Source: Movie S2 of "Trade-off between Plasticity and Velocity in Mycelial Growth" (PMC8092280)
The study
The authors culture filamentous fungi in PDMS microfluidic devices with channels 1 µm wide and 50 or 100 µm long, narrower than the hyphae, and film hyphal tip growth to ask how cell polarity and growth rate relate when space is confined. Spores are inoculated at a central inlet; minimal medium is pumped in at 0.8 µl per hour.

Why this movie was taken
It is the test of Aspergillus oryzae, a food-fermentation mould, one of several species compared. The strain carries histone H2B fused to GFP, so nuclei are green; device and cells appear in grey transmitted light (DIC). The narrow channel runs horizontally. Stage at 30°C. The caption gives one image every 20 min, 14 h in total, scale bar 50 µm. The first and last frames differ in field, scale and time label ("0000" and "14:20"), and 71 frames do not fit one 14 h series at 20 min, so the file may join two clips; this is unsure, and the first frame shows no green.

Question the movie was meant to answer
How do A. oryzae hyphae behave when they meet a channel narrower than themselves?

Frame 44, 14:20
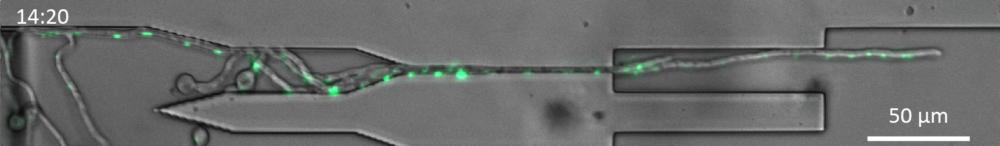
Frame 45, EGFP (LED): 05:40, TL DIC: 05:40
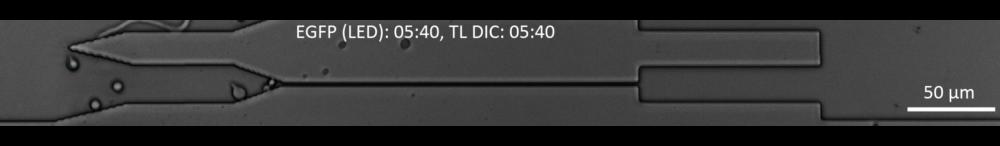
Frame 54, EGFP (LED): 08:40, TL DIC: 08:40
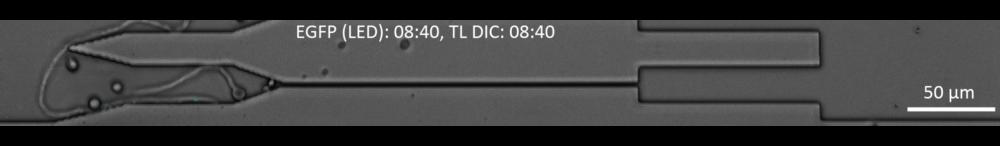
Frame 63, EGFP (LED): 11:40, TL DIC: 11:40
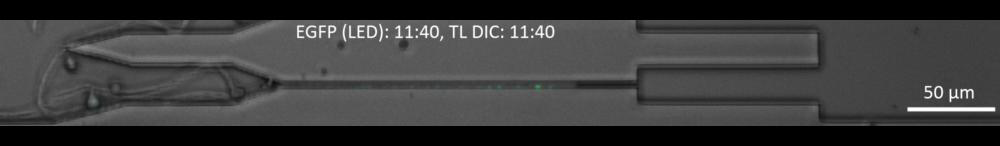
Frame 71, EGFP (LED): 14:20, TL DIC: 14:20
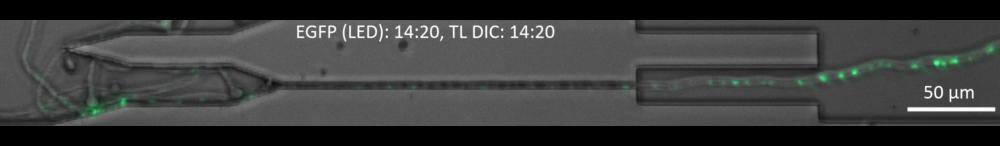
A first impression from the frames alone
Linear tip speed hardly changes although the width of tube being built falls and then rises several-fold. Seen: the tip advances at about 1.1 µm/min before entry, 1.1-1.4 inside the 1 µm channel and 1.5-1.8 after exit, where the tube is about 4-5 µm wide. In the first clip the values are about 0.7-1.0 inside and 1.0-1.4 outside. Inference: surface and volume made per minute must drop on entry and rise several-fold within one 20 min interval at exit, with no pause, burst or swelling. If vesicle supply alone set speed, the thin tip should run faster inside and slow on widening. So extension may be set by something per unit length (cytoplasmic advance, microtubule transport, polarity-site movement), with excess supply held back or used elsewhere. The channel height is not known to me, so the volume change is not quantified.

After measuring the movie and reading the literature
Squeezed mould tips keep growing, faster after exit
In both koji-mould hyphae measured, the tip kept growing through a channel narrower than itself and came out about a third faster, with no pause seen at 20-minute sampling; the source paper already plots this, and what sets the speed was not tested.

The tests that would settle this could not be run: channel height in this device, a vesicle or membrane marker, faster imaging and more hyphae. What follows is seen in two A. oryzae hyphae; the cause is untested.

A hypha builds wall and membrane at its tip, so squeezing it asks whether tip speed follows the material needed. The first reader said that speed hardly changes while width falls and then rises.

That is partly confirmed. Tip positions inside the channel are sharp edges and the scale bars of the two clips agree. Before, inside and after the channel the means are 0.94, 1.24 and 1.64 µm/min in one clip and 0.62, 0.92 and 1.21 in the other. So 2 of 2 keep growing with no slow-down on entry, but 2 of 2 are also 1.3-fold faster after exit, and constant speed is the worst model in both. The clips disagree on why: one fits a steady rise with time, the other a step at the exit. No pause or swelling shows at 20-min sampling. A single N. crassa hypha in high salt, sampled every 10 min, does pause about 30 min after exit; a pause that long should have shown here.

The interpretation is not supported. It assumed that both surface and volume change several-fold, with height unknown. A later paper using a similar device measured channels 1.4 µm wide and 2-3 µm high; the parent design is 1 by 4 µm. If those hold, a 4 µm hypha gains about 3- to 4.5-fold in cross-section at exit but only about 1.3- to 1.9-fold in perimeter. A flattened tube needs nearly as much wall as a round one, so limited supply would not predict a large slow-down. Volume output may still rise about 4- to 6-fold. Ageing of the hypha, drag in the channel and a width-speed link known in free A. oryzae all remain open.

The result is in the source paper. Fig 1C plots the first clip as 28, 42 and 58 µm/h before, in and after the channel, the text reports undiminished rates for n = 30, and Fig 3B compares width and rate. Its Discussion and a commentary already treat unchanged vesicle delivery in a narrower tip.

It is not a general rule: F. oxysporum falls from 79 to 52 µm/h after exit in Fig 3A, and other groups report slower growth in confinement. What is left is an estimate from borrowed dimensions, so I score it low.

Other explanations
1. Drag or restricted flow in the channel, released at exit (about 25%). For: clip 2 favours a step, and both clips are 1.3-fold faster outside. Against: clip 1 needs no step; no slow-down on entry in 2 of 2.
2. Width-linked speed: wider hyphae run faster (about 10%). For: thick A. oryzae hyphae elongate faster than thin; hyphal width differs before v after the channel only in this species. Against: that is free hyphae over tens of hours; tips here did not slow on narrowing.
3. Speed set per unit length, excess supply held back, the first reader's view (about 10%). For: speed stays within about 1.3-fold across the exit while volume demand probably changes more. Against: speed is not constant; no marker; wall demand is probably much less changed than assumed. Not excluded.
4. Splice, scale or drift artefact (under 5%). Against: chamber lengths agree between clips and drift is small.

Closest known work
Nearest: PMC8092280 (source, opened), the same movie and the same result, plotted. Next: PMC12345142 (opened at passages), wild-type F. oxysporum with no significant difference in elongation inside v outside a 1.4 µm channel, height 2-3 µm inside; different species, no volume rate in the passages read. PMC5431147 (opened at passages): pollen tubes 22 ± 4 v 23 ± 3 µm/min before and after a 1 µm gap. PMC8262946 (opened): commentary, same speed at smaller diameter, and the same number of vesicles delivered so that more may accumulate, in N. crassa; close to the first reader's idea. PMC12456952 (opened at passages): thick A. oryzae hyphae elongate faster. Against a general rule: PMC7481688 and PMC11684722 (opened at passages) report slower growth under confinement in most species tested, F. falciforme changing only marginally. Left as new: only the estimate separating volume from surface at exit, from borrowed dimensions.

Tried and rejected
A first GFP track of S8 locked on to the burned-in clock and was discarded, then redone below it (frames 45-47 still spurious). Step fits before entry and after the tip left the channel are meaningless and unused. The 0.93 reading in clip 2 (frames 61-62) may be an error or a real dip; kept in the mean, not interpreted. Automatic F. oxysporum steps failed in several rows. Filled-channel width is below this resolution, so bulging of the channel wall was not tested. My first 75% for the ageing account was too high with the clips disagreeing 1 to 1, and is lowered to 50%.

